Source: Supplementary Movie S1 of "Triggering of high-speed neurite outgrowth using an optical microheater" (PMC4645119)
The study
The authors focus a 1,455-nm infrared laser, which water absorbs strongly, through a microscope to warm a small spot near rat hippocampal neurons in culture. This makes a concentric temperature gradient around the spot. They test how neurons and their neurites respond to it, and whether calcium, the cytoskeleton and molecular motors are involved.

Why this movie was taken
It is the basic description of one neuron before and after the laser is turned on, with no drug mentioned. The cell membrane is stained with CellMask (white) and imaged by confocal microscopy, in a single panel. Neurons for this kind of experiment were usually about 1 day in vitro. The starting temperature is 36 °C and the laser power 12 mW; local warming is about 5 °C. The printed clock runs from -60 s to 123 s, about 1 s per frame. Heating starts at 0 s; most experiments in the paper heat for 60 s, but the duration is not stated for this movie. A yellow circle marks the heat source. Scale bar 10 µm.

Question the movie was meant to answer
Does local heating change the shape or movement of the neuron's neurites, and if so when, where and in what direction relative to the heat source?

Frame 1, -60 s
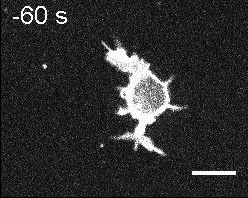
This young hippocampal neuron is at an early stage of neurite outgrowth, before any process has become an obvious axon. CellMask outlines the plasma membrane around a soma about 10 µm wide, with a dimmer interior that is probably mostly nucleus. Two main processes leave opposite poles of the soma: a broad, blunt one with a ragged margin and thin spikes at its end, and a narrow-necked one that splits into tapering branches. Short spikes and small lobes, probably filopodia and small lamellipodia, project elsewhere from the soma.

In young neurons generally, such processes repeatedly extend and retract. Actin polymerisation pushes the tips outward, while myosin II and retrograde actin flow pull back; microtubules, with dynein and kinesin, support and lengthen the shaft, and calcium tunes both systems. All of these steps are temperature sensitive, so a local rise of about 5 °C could shift the balance on the side nearest the heat and give outgrowth a direction.

Here the cell is at its uniform 36 °C baseline, 60 s before heating, with no heat-source mark yet. Its outline is already asymmetric, so any response must be judged against the spontaneous motility of the coming minute; a single frame cannot show which tips are advancing.

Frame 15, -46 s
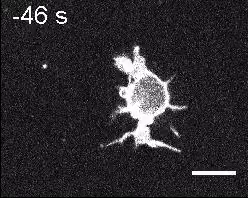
The unheated neuron is already remodelling its processes within seconds, while its soma holds still. The broad process loses its end spikes and draws its blunt tip back about 2-3 µm, as a narrower protrusion rises from its shoulder, so one part withdraws while its neighbour advances.

At the opposite pole, the process keeps its neck but reshapes its branches. One thins, tilts away from the soma and lengthens by about 3 µm, almost reaching a small bright spot that already lay beyond its tip; the spot could be an attached particle or the branch's own end showing in focus. The other shortens and broadens by -53 s, then a fine branch emerges at a wider angle and ends about 3 µm from the old tip. Such speed and reversibility suggest actin-driven filopodia and lamellipodia, with local shifts between polymerisation and myosin-aided retrograde flow, more than microtubule-based shaft growth.

A rod beside this process, apparently detached from -48 s, changes angle; it is probably a waving filopodium whose base lies outside the confocal plane.

Heating must therefore produce a consistent directional bias to stand out from this spontaneous motility.

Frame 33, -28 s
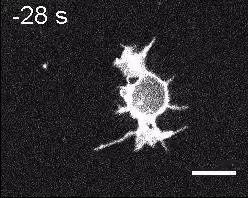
The neuron now spreads membrane at both poles, turning separate protrusions into growth-cone-like fans. At the broad process, the gap between the retracted tip and its shoulder protrusion fills by about -37 s, and new spikes appear along the rim by -31 s. Branched-actin lamellipodia probably fill the spaces between actin-bundle filopodia.

At the opposite pole, the detached rod becomes continuous with the soma-neck region by -43 s, supporting the idea that it was a filopodium partly outside the focal plane. It meets the adjacent branch, and the triangular gap between them shrinks to a small hole by -28 s, probably through lamellar spreading and lateral merging. That branch's tip now points at a higher angle, toward the soma's level, while the thin opposite branch lengthens by roughly 2-3 µm. A lateral soma filopodium sweeps outward from -45 s and looks long at -40 s but short one second later, so it more likely tilted out of focus than retracted.

Unheated processes can thus gain several micrometres within 20 s, so extension alone would not demonstrate a heat response.

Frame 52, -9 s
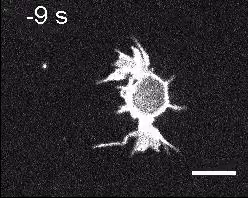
The neuron, still unheated, keeps remodelling both growth-cone-like ends around a stationary soma, mostly by swinging and bending its protrusions. At the necked process, the last hole closes by -25 s, supporting the idea of lamellar merging, and the neighbouring branch sweeps through roughly 60°, from pointing toward the soma's level to pointing away from it. The long thin branch kinks near its base by -12 s and more sharply by -9 s, while its tip hardly moves. The tip is probably adhered as actin flow or lamellar motion displaces the proximal shaft.

The fan at the other pole resolves into separate spikes. Its longest spike bends, shortens by -18 s, then folds alongside its neighbour and shows a thin tip again. Between -12 and -9 s, a pointed protrusion about 5-6 µm long appears at the fan's base. That is too fast for typical actin-driven growth, so an existing protrusion probably swung into the focal plane. It precedes heating and cannot count as a response.

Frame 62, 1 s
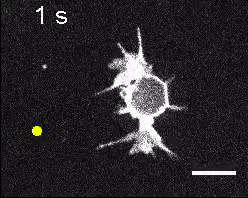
The neuron reaches heating onset still remodelling spontaneously, so its shape at 1 s mostly records events before any warming. At the necked process, the kinked branch straightens between -7 and about -2 s while its tip stays within about 1 µm. This fits the adhered tip suggested earlier, with the shaft probably pulled taut by actomyosin tension or freed from lamellar displacement.

At the opposite pole, the folded spike swings outward into a straight filopodium by -2 s, and a second spike is distinct by 1 s. The pointed protrusion at the fan's base had rotated toward the future heat source by -4 s, before the laser came on.

The heat source now sits about 14-16 µm from this protrusion and the straightened branch, roughly half its distance from the outermost tips. The protrusion's tip moves 1-2 µm farther out between -1 and 1 s, but most of that gain is present at 0 s, before the laser marker appears, so it is not a heat response. At 1 s the soma's interior signal drops by about 13% in a single frame and the background darkens with it, which fits thermal dimming of CellMask as warming begins better than a focus shift.

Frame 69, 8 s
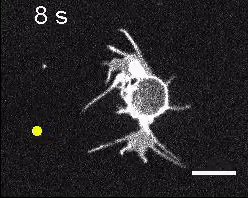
Within seconds of heating onset, the neuron lengthens thin protrusions on both sides, and those nearest the source also turn toward it, while its soma stays put. The pointed protrusion at the fan's base, already turned that way before heating, lengthens steadily from roughly 5 to 10 µm and bends toward the source, bringing its tip about 4-5 µm nearer. The branch at the necked process gains about 2 µm on its heat-facing side. The fan's two spikes swing toward the warmed side, and its lobe puts out a new hooked filopodium by 4 s.

The bias is incomplete, because the necked process's far branch separates into two strands and reaches about 3 µm outward, away from the heat, slightly more than the heat-facing branch gains. A far-side soma filopodium also gains nearly 1 µm.

The fastest extension, about 0.7 µm/s, probably exceeds filopodial actin assembly alone, so unbending or movement into focus may contribute. Warming may also speed polymerisation and motors, but bath flow could push free spikes passively. Continued lengthening makes a focus shift alone less likely.

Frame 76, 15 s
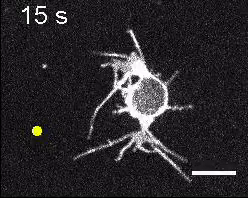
The neuron keeps lengthening its thin protrusions during heating, but they do not all home in on the source. The heat-facing branch of the necked process extends about 3-4 µm, bringing its tip to about 10 µm from the source. The fan-base protrusion grows from roughly 10 to 14 µm, yet its tip comes closest by about 12 s, then swings aside and bends around the source, ending no nearer than at 8 s.

Extension also continues away from the heat: one strand of the far branch gains 3-4 µm. Meanwhile the lamella between these branches narrows, probably because its branched actin is retracting or its membrane is drawn into the filopodia.

In the opposite fan, one spike lengthens and turns toward the warmed side, while the longest swings back away, so the earlier shared turn did not last. Their opposing movements make uniform bath flow less likely. Warming may promote protrusion broadly, with direction still set partly by each filopodium's own actin and adhesion.

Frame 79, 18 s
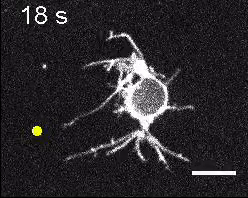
The neuron now swings several free protrusions toward the heat at once, mostly by turning and bending. The fan-base protrusion reverses its earlier sideways swing, bringing its tip from about 12 to 6-7 µm from the source while gaining only about 1 µm in length. Its mid-shaft disappears at 17 s and returns, so it is probably sweeping through the focal plane, unattached along much of its length.

In the fan, the longest spike bends over sharply toward the warmed side and its neighbour rotates toward the source. At the necked process, the heat-facing branch gains about 2 µm and a shorter branch swings alongside it. The long far strand also turns heatward, then appears about 4 µm shorter by 18 s, through retraction or loss of focus.

Two filopodia on the soma's far side barely move, arguing against whole-cell displacement. Local actomyosin forces could rotate these filopodia, but weak convection or thermal forces remain possible.

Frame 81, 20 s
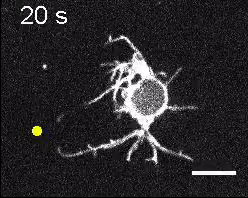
The neuron now steers two long filopodia from opposite poles toward the heat, so they converge on it. The heat-facing branch of the necked process first extends about 2 µm, then by 20 s its tip hooks toward the source, closing the gap from about 9 to 6 µm. Its shorter neighbour aligns with its shaft by 19 s, probably by lateral adhesion, and the next two short branches swing the same way.

The fan-base protrusion's tip reaches about 5 µm from the source by 19 s. At 20 s its distal shaft is mostly invisible, but a faint fragment near the old tip position suggests that it left the focal plane rather than retracted.

The response remains mixed: a fan spike appears 4 µm shorter, by retraction or defocus, while the fan's lamella opens into separate strands. The far strand and one far-side soma filopodium each gain about 1 µm away from the heat. Sequential extension and hooking suggest bending along the shaft, perhaps from local actomyosin forces, though passive thermal forces are not excluded.

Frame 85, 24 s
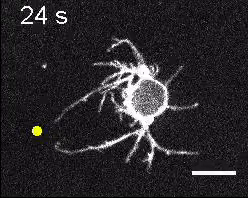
The neuron now holds two long filopodia from opposite poles near the heat, with their tips about 5-6 µm from its centre. The fan-base filopodium regains a continuous shaft by 23 s, with its tip close to the fragment left at 20 s, so it had left the focal plane rather than retracted. The heat-facing branch straightens toward the source by 22 s, then curls again by 24 s, while most of its side spikes disappear. Both tips waver instead of crossing the hottest point, perhaps because extension and actomyosin bending reach a limit there.

Behind them, the broad process's lamella shrinks about 2-3 µm toward the soma, leaving a thinner spike that bends further heatward. The membrane loop beside the soma opens, and one strand becomes a filopodium swinging toward the source. Actomyosin contraction is a likely cause of the lamellar withdrawal, possibly releasing membrane and actin to the filopodia.

Away from the heat, the far strand bends and gains about 1 µm, so motility remains cell-wide while the longest reach is heatward.

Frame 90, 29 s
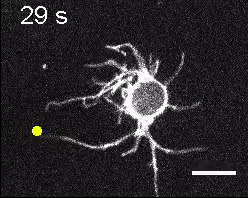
The neuron now brings one filopodium almost onto the heat source, mainly by reshaping it. The heat-facing branch of the necked process uncurls from 25 s, and its shaft bends toward the source, so its tip closes from about 5.5 to 2 µm while the branch lengthens by only about 1-2 µm. This weakens my earlier idea of a limit 5-6 µm from the heat.

The fan-base filopodium instead bows its shaft away while its distal end keeps hooking toward the source, holding the tip about 4-5 µm off. Tip and shaft can therefore bend in opposite senses, which fits local actomyosin forces better than a uniform pull, though local convection remains possible.

Motility elsewhere persists: a short branch of the necked process reaches about 5 µm farther, roughly crosswise to the heat. It gains over 3 µm within one second, so it probably unfolded or swung into focus. A far-side soma filopodium and the far strand also lengthen by roughly 2-3 µm.

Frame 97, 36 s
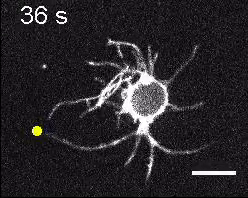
The neuron now keeps its two long filopodia at the heat and sends a third protrusion after them. The heat-facing branch stays about 2 µm from the source while its S-shaped shaft smooths into one arc, so it is holding position rather than advancing. The fan-base filopodium's hook opens by 30 s, and its tip wavers, then curves back to about 4 µm by 36 s. Its faint distal end may reach farther than CellMask shows if it leaves focus or warming dims the dye.

Nearer the soma, one of the broad process's loose strands moves heatward from 30 s, joins the base of the fan-base filopodium by 34 s, and ends as a tapered tip 8-9 µm closer to the source. Unfolding and lateral merging probably explain this better than actin assembly alone.

The crosswise branch loses about 4 µm within one second, then swings slightly heatward, supporting focus-plane movement rather than growth. The far strand and a far-side soma filopodium still gain 2-3 µm away from the heat.

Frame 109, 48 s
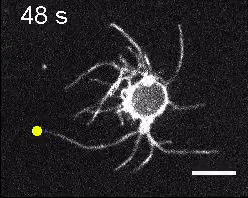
The neuron now holds only one visible filopodium at the heat while others turn to follow it. The necked process's heat-facing branch keeps its tip about 2 µm from the source. The fan-base filopodium loses its mid-shaft by 38 s while a distal fragment lingers near the old tip, then vanishes by 40 s. It probably left focus first; later retraction cannot be excluded. Dye dimming alone is unlikely, since the other branch remains visible in similar warmth.

A fan filopodium roughly doubles in visible length, to about 14 µm, as it arcs heatward, bringing its tip 7-8 µm closer over several seconds. That sustained change suggests actin-driven extension plus bending, though unfolding may contribute. The broad process's strands gather into a tapered spike, and the necked process's two short branches swing heatward.

The hooked spike instead straightens away from the heat after 42 s. A far-side filopodium swings toward the warmed side, but its sudden visible gain of about 4 µm after 46 s probably reflects entry into focus.

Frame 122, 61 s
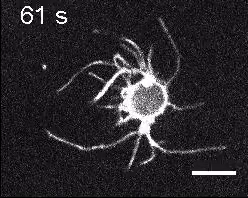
The neuron keeps recruiting protrusions toward the heat until the laser apparently goes off between 60 and 61 s, when its marker vanishes and the soma signal rebounds in the same frame. The broad process's spike joins a neighbouring strand by about 52 s, and its tip reaches about 8 µm from the source. Its distal half fades to a trace at 59 s, reappears at 60 s with the tip about 6 µm from the source, and is gone at 61 s. The first fading is therefore a focus change, whereas the final loss coincides with cooling. The necked process's outer short branch also bends heatward, while the fan filopodium gains about 2 µm. A soma spike facing the source lengthens by 57 s.

Between 60 and 61 s, the outer short branch also loses its long distal half, and the soma spike is shorter by 61 s. So abrupt a change is too fast for disassembly; unbending, or release from thermal or flow forces that carries tips out of focus, is more likely. The main heat-facing filopodium stays put, its tip still about 2 µm from the heated point, so its extension outlasts heating at least briefly. Its brighter CellMask signal fits release from thermal dimming, not added membrane. Away from the heat, the far strand curls, then straightens about 1-2 µm farther out, and one far-side soma filopodium now spans about 16 µm.

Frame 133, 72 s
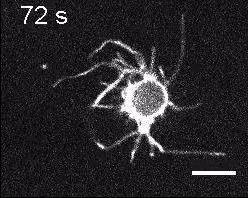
The neuron now withdraws its main heat-facing filopodium, starting within 1-2 s of laser-off. The tip, about 2 µm from the heated point at 61 s, retreats over the next 10 s, with one rebound of nearly 2 µm at 65 s as the shaft straightens, until its bright part ends 11 µm back at 72 s. The shaft's elbow also moves about 5 µm toward the soma, so actin disassembly and myosin-aided rearward pull probably contribute. A faint distal arc and the rebound suggest that curling out of focus exaggerates the loss. The extension thus barely outlasts the heat.

A heat-facing soma lobe shrinks away, and the necked process's short branches end shorter, although one first lengthens until about 66 s. The unheated-side far strand keeps its reach, so the whole cell is not contracting.

Heatward bias does not reverse everywhere. The fan filopodium seems to lose 5-7 µm but reappears near its old tip, so it had left focus. The fan's outermost spike bends 8 µm closer to the former hot spot after 63 s, showing that such turning does not require ongoing heating. Two other heat-side spikes meet at their tips, possibly adhering.

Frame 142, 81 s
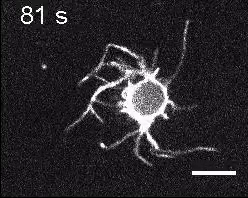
The cooled neuron does not withdraw every heat-side protrusion. It shortens some and brings others back into view. The main heat-facing filopodium loses about 1-2 µm more of its hooked end, leaving a bright knob. The knob could be a shaft running vertically through focus, so the true loss is probably smaller than it looks. The fan filopodium's visible tip draws back about 6 µm, wavering in and out of view, as the outer spike bends down and overlaps its distal part.

The broad process's spike, cut short at a sharp tip at 72 s, now continues about 8 µm farther and carries a side fork. Detached fragments appear beyond its end from 73 s before the shaft becomes continuous by 80 s. This favours a distal part that had stayed outside the focal plane since laser-off, rather than full retraction and new growth.

A short branch of the necked process lengthens 2-3 µm and curls away from the former hot spot, while the far strand becomes wavy. Directional bias is fading, but actin-driven motility probably continues.

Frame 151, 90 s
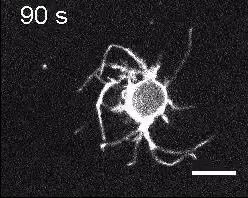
The cooled neuron stops withdrawing its main heat-facing filopodium and joins it to a protrusion from the opposite pole. Its knobbed end holds its position, so post-heating retraction has stalled, perhaps at an adhesion. Meanwhile the broad process's side fork lengthens from about 4 to 8 µm by 84 s, too fast for typical filopodial actin assembly alone, then gains about 1 µm and visibly meets the knob by 90 s. Unfolding into focus probably caused the rapid phase; true adhesion is unproven. The spike's other arm loses its proximal shaft by 87 s while a distal piece persists, indicating defocus.

Without warming, a soma lobe facing the former hot spot advances about 2 µm, and a short branch of the necked process reverses its curl toward that side. Away from it, a second strand lengthens, bows and crosses the far strand. Motility therefore continues with mixed directions, and individual heatward turns are not proof of a heat response.

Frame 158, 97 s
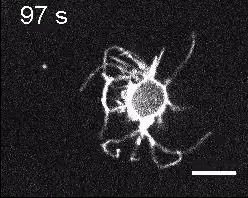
The cooled neuron keeps rearranging protrusions without heatward advance, as the main heat-facing filopodium brings back a hidden distal end. Beyond its knob, a shaft of roughly 4-6 µm appears by 94 s, then hooks back toward the soma. The knob was therefore probably a bend leaving focus, and bright-end measurements exaggerated post-heating retraction.

The fork from the broad process separates from the knob by 94 s and swings back by 96 s, so their contact was not a firm adhesion. Higher on the same fork, the shaft moves about 1-2 µm inward after 94 s while the soma's heat-facing spike extends, and they meet by 96 s. The shaft then shows an angle at the junction, suggesting tension or local adhesion, though overlap is possible.

Away from the heat, the second strand's end folds onto the far strand, closing a loop, while the far strand holds its reach. Actin-driven bending and lateral contact probably now dominate, without renewed directional bias.

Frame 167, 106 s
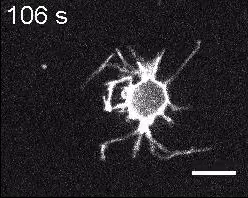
The cooled neuron keeps swinging and uncurling protrusions, and the former hot spot no longer draws them. On the broad process's fork, the free distal piece pivots from pointing at the necked process, outward through the formerly warmed side by 102 s, then back toward the fan by 106 s. It turns about the junction with the soma's heat-facing spike, which holds still. That fixed pivot favours real adhesion over simple overlap; the piece's shrinking visible length could be tilt or retraction.

The main heat-facing filopodium opens its hook by 102 s, but its elbow stays put and its end points away from the former source, so this is unbending without renewed advance. Away from the heat, the second strand peels off and recurls, then straightens beside the far strand, which swings about 3-4 µm sideways. Their loop was therefore a transient contact. A web between spikes at the broad process's base probably marks lamellar spreading, though focus may contribute.

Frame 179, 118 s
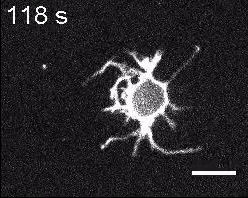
The cooled neuron now zippers neighbouring protrusions together and draws membrane inward, with no renewed heatward advance. On the fork loop, the shaft shifts 1-2 µm toward the soma, and its junction slides along the soma spike, leaving about 3 µm of spike projecting. The contact therefore probably bears tension but can slip, so it was not the fixed pivot I suggested.

In the opposite fan, the outer spike's peak sinks about 2 µm by 117 s, while the joined distal tip barely moves, consistent with a distal anchor. At 118 s its upper arm fades within one second and only the strand below is clear, so it has more likely left focus than merged. Away from the heat, the second strand joins the far strand from the base outward; its free hook is gone by 118 s as the far strand withdraws about 2.5 µm. The broad process's web collapses into a dense knob by 110-112 s, so that spreading was brief.

The main heat-facing filopodium's end swings outward, but its elbow moves 2-3 µm inward: straightening, not growth. Actomyosin tension and lateral adhesion probably dominate.

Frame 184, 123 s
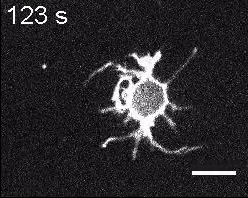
The cooled neuron ends the movie still folding and joining its protrusions, with no renewed advance toward the former hot spot. In the fan, the outer spike reappears at 119 s as a separate arc above the lower strand, meeting it distally, and stays visible until 122 s before losing its middle again at 123 s. Its fading at 118 s was therefore loss of focus, though the shared distal contact still looks stable.

Beside the soma, the fork loop's enclosed space narrows and a membrane bridge divides it. Its free corner, apparent by 119 s and pointed by 121-122 s, is drawn in by 123 s, consistent with lamellar spreading plus actomyosin tension.

The main heat-facing filopodium barely moves, and a short neighbour gains less than 1 µm. Overall, this cell lengthened thin protrusions on both sides within seconds of heating, with bending and the closest approach toward the heat. After cooling the heat side withdrew nearly to its starting reach, while the far side kept part of its gain. Spontaneous motility and focus changes leave individual turns ambiguous.

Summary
This young neuron explores its surroundings with filopodia and lamellae, probably through a balance of actin assembly, actomyosin pulling and adhesion. From -60 to 0 s, still unheated, it swings, merges and retracts protrusions within seconds around a stationary soma. By 8 s of heating, a heat-facing filopodium at each pole is extending or bending toward the source, while the far strand reaches outward at least as fast. The branch of the necked process roughly doubles in length, comes within about 2 µm of the source by 29 s and stays there until heating ends between 60 and 61 s. The opposite filopodium reaches 4-5 µm, then leaves view by 40 s, when other protrusions turn heatward. Meanwhile lamellae thin into strands, and a far-side soma filopodium grows from about 3 to 16 µm.

At laser-off, the distal parts of two other heat-side protrusions vanish within one second. The main filopodium starts withdrawing within 1-2 s, and its bright part ends about 11 µm back by 72 s. Some of this is curling out of focus. From 81 to 123 s, protrusions bend, touch and join without consistent direction. Calcium, motors and cytoskeleton are unlabelled here, so their roles are inferred.

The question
Partly answered. Local heating coincides with rapid outgrowth and bending of thin protrusions on both sides of the cell, with the closest approach and most of the added membrane on the heat side. It is visible by 8 s, strongest at 29-60 s, and partly reversed at 61-72 s. The best evidence is the necked process's heat-facing branch: its tip stays 13-14 µm from the source from -28 to 1 s, then is about 12 µm away at 8 s, 2 µm at 29 s and about 15 µm at 81 and 123 s, a full return.

Outgrowth is less directional than that branch suggests. Mean reach from the soma centre rises from about 13 to 20 µm on the heat half and from about 9 to 14 µm on the far half. Late in the movie the heat half is back near its starting reach, while the far half still reaches about 13 µm. One fan spike bent heatward after 63 s, without heat.

One cell in one focal plane, with strong baseline motility, cannot establish causation or exclude passive thermal forces here. In the same study's flow control, bath flow alone produced little outgrowth, whereas heating the same cell produced rapid outgrowth, much of it away from the source. That argues against simple convection. CellMask dims in one frame at laser-on and rebounds at laser-off, so brightness does not report added membrane. No shaft or soma migration is evident.

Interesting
First, the lamellae at both poles (8 s) become mostly thin strands by 29 s, and a dense, ragged mass reforms at the broad process by 123 s. The lamellae do not return when the dye rebounds at 61 s, so dimming does not explain their loss. Warming may shift actin from branched networks toward bundles, or contraction may strip the lamellae. I am moderately sure of the change, less of its cause. Imaging actin and Arp2/3 in three dimensions, with and without myosin II inhibition, would test this.

Second, the far-side soma filopodium, about 3 µm long at -60 and 8 s, lengthens to about 11 µm at 36 s and 16 µm at 61 s, then shortens only to about 11 µm by 123 s. Heating may raise motility cell-wide, perhaps through calcium, with gains that outlast it, but focus or chance could contribute. Volumetric calcium imaging and sham heating would help.

Third, filopodia of the same neuron touch and appear to slide, bear tension or separate (90-118 s). Dendritic filopodia of older hippocampal neurons make transient contacts with one another (PMC3788765), and in other cells actin-myosin twisting makes filopodia rotate and coil (PMC8960877). Either could act here, though overlap remains likely in places. Super-resolution volumes and blocking adhesion molecules would test it.

